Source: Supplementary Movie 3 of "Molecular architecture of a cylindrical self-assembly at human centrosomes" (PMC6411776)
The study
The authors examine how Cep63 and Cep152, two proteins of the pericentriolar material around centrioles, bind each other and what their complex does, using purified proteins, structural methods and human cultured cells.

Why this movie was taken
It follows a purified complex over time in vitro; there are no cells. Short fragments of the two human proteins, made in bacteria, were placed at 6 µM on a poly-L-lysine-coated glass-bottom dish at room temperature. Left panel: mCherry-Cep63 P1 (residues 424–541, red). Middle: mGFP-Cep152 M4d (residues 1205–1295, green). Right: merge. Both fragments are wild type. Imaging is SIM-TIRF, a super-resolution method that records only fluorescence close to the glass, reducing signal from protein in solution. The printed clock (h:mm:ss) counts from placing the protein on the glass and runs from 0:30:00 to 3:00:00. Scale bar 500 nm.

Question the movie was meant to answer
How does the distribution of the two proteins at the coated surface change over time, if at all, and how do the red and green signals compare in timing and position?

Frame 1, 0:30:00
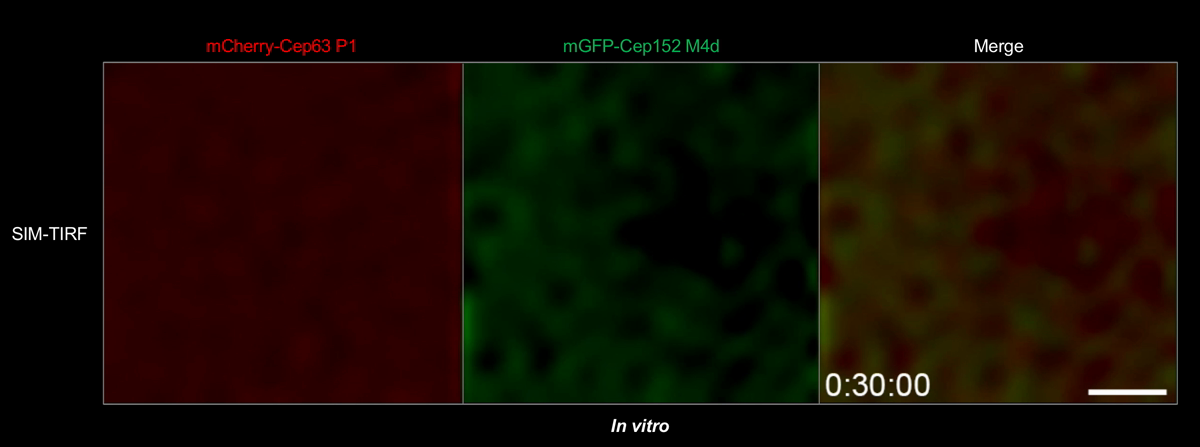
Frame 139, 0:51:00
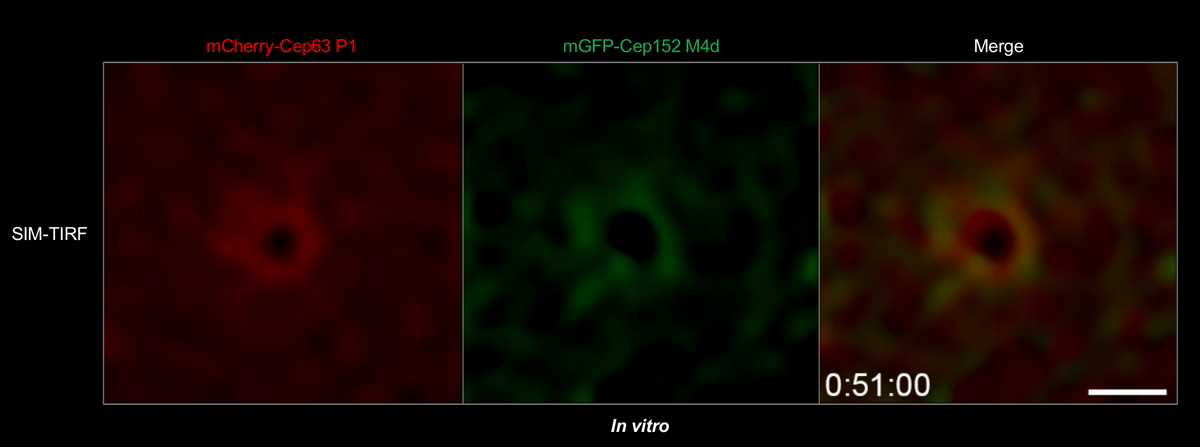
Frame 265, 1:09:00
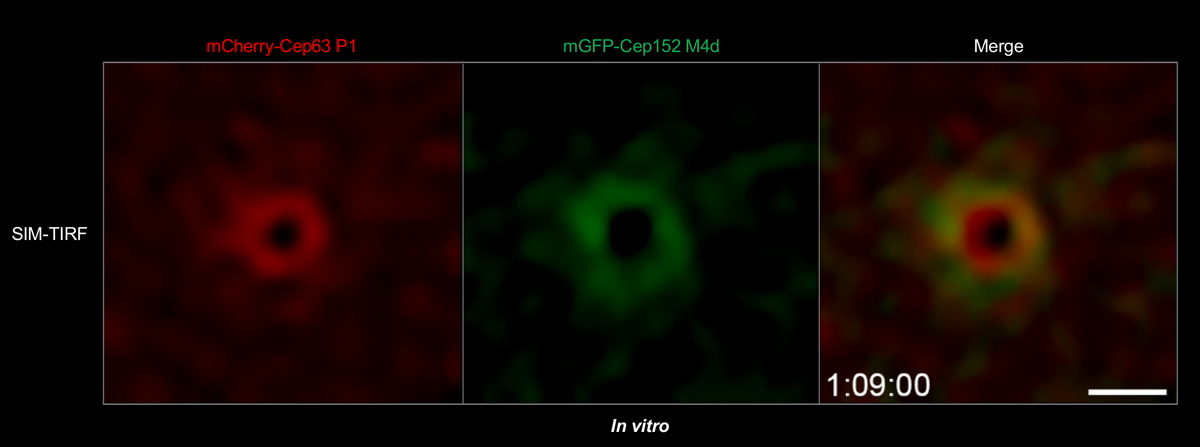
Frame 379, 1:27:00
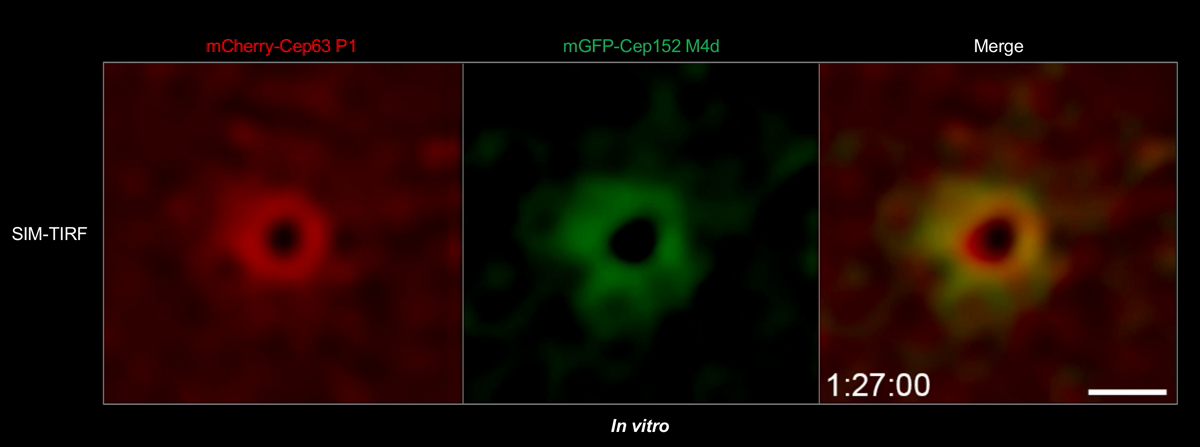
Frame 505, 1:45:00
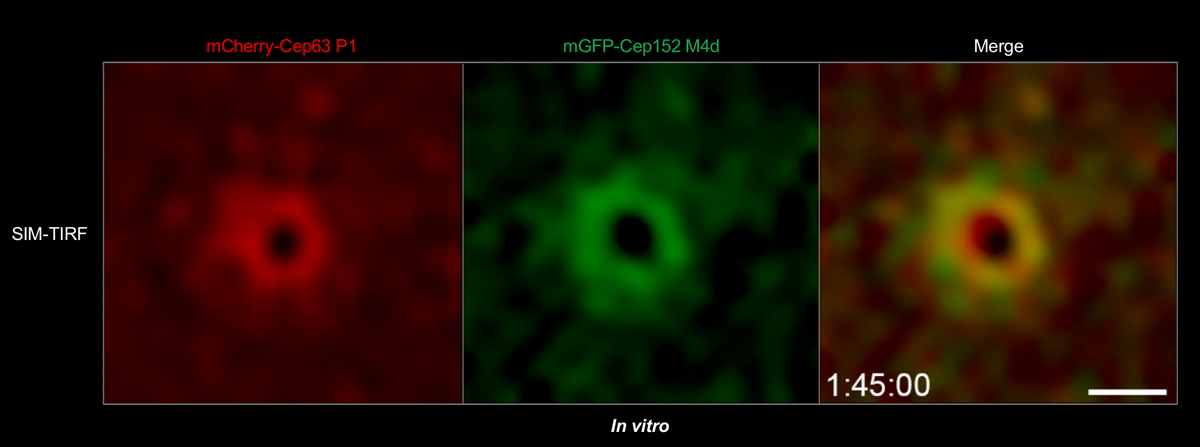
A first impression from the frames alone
The hole appears before the wall: exclusion comes before enrichment. Seen: at about 0:36 Cep63 P1 shows a dark core with only a trace of a rim. At 0:42 Cep152 M4d shows a sharply bounded void about 400 nm wide, while the protein around it is barely brighter than the film. The wall strengthens only later, around that void. Inference: if fragments first joined as arcs and then curved closed, bright arcs should come before a clear hole. Hole-first order better fits an unlabelled particle or coat defect that excludes film and then collects protein on its edge, a small gas or liquid inclusion, or a ring already formed in solution that lands and shades the film beneath. This bears directly on whether the ring is self-curved. Weak signal and SIM edge effects could exaggerate the early core.

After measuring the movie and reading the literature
Ring hole and faint wall appear together
In the single ring filmed, the dark centre and a faint rim of Cep63 fragment appear in the same 3-minute step; at that first moment the centre is darker than so weak a rim would explain, and the rim then brightens for about half an hour.

The movie asks how two bound fragments of Cep63 and Cep152 turn a protein film on glass into a ring. The first reader proposed that a hole comes first and the wall later, which would speak against a ring that curls itself closed.

What could not be tested comes first. One ring is filmed, no other deposited movie is a time-lapse, and there are no raw frames, no images of bare glass and no mutant time-lapse. The cause is therefore untested, and everything below concerns one ring.

The literal claim fails. In the Cep63 channel nothing reproducible marks the site at 0:30 or 0:33. At 0:36 a core 45% below the film appears together with a rim 17% above it. Pasting a hole alone into real film never made such a rim (0 of 830), so enrichment starts in the same 3-minute step.

A weaker claim survives. At 0:36 the core is deeper than the later ring, scaled to that rim, would give: predicted -5 to -9, observed -18, matched in 0 of 648 and 0 of 182 placements with both templates. At 0:39 and 0:42 the answer depends on the template, and by 0:45 no excess remains. Relative to the film of the moment, the core reaches its plateau by 0:42 while the rim rises until about 1:09. In absolute grey levels, however, the core deepens to the end and the rim is ahead from 0:54. The lead is thus brief, and SIM reconstruction remains a real alternative.

The Cep152 evidence fails. That channel is clipped to zero over much of the panel, similar voids occur elsewhere, and its rim at 0:42 is already 2.3 times the far film.

The inference is under-determined. The rim is above film at 86% of angles when first seen and all round 3 minutes later, so no arc stage is seen, but one shorter than 3 minutes is not excluded. A quickly closing ring, a landed hollow shell, and a bubble or coat defect would all empty the centre fast and fill the wall slowly. Rings lie in rows at a fixed time, but the measured alignment holds only at the shortest distance, and a hydrophobic-motif mutant makes no rings.

The paper reports rings at about 50 min with diameter 'determined early'. Its panels skip 1-50 min, and its model shows lateral and vertical growth without a hole-first step. A review by the group calls the founding step a mystery. Their phase-separation paper could not be opened. What is left as new is small: onset at 0:36 in this ring, with core and rim together and the core briefly in excess.

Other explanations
Footprint origins 1-3 and the artefact 4 are alternatives; likelihoods are approximate.

1. Particle, nanobubble or coat defect as template. For: sudden core; rings lie in rows at a fixed time (Fig. 2c, Supp Fig. 2b); in Movie 1 pairs closer than 20 px share an orientation (0.50 vs null 0.13, 38 pairs, 0 of 500 shuffles). Against: not significant at 30 or 45 px (p=0.23, 0.08); drawn grid lines may add false spots; flow or washing could make rows; the hydrophobic 4A/5A mutant makes no rings; no stable precursor hole at 0:30-0:33. 0.2.

2. Hollow assembly made in solution that lands. For: sudden onset; hollow spheres reported in tubes (unpublished there). Against: the wall grows smoothly for over 30 min. 0.15.

3. Self-curving ring that closes in under 3 min with a film-excluding lumen. For: 86% then 100% closure; mutant dependence; paper reports constant diameter. Against: an arc stage is neither seen nor excluded at 3-min sampling. 0.4.

4. SIM or background-subtraction artefact as main cause of the deep early core. For: green clipping; core/rim ratio drifts again late (-0.58 to -1.05); one decisive time point. Against: red texture has no positive side lobe; paste-in control at 0:36. 0.25.

5. Green-dark patch at 0:30-0:33 as a pre-existing exclusion zone: rejected, red is not reduced inside it (40.6 vs 41.0; 51.6 vs 50.0).

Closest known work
Nearest, opened: PMC6411776 (source): same ring, diameter set early. New here: onset of core and rim together at 0:36 in this one ring, about 15 min before the stated ~50 min, and the early core excess.

PMC7479937 (opened, passages): calls the founding of the structures 'a mystery', offers lateral/longitudinal, helical and stacked-ring models, and mentions hollow spheres in tubes; no hole-first data.

PMC10336005 (opened, passages): stepwise oligomers; cylinders on poly-lysine at fixed times, legend marks incomplete cylindrical assemblies; no core timing in the passages read.

PMC7781590 (Cep63-Cep152 phase separation): tried, not in the open collection, unread; could contain related kinetics.

PMC10870063 and PMC12009431 (other hollow protein bodies): search results only, not opened.

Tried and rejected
- Hole strictly before rim: rejected at 3-min sampling.
- Hole complete by 0:42: rejected in absolute grey levels; true only as a fraction of the film at that time.
- Green void as evidence: rejected, floor-clipped.
- Pre-ring green-dark patch: rejected, no red counterpart.
- Ring-only explanation: rejected at 0:36 under a linear blur; undecided at 0:39-0:42; adequate at 0:45.
- Row alignment as proof of surface templating: rejected, holds at one distance only.

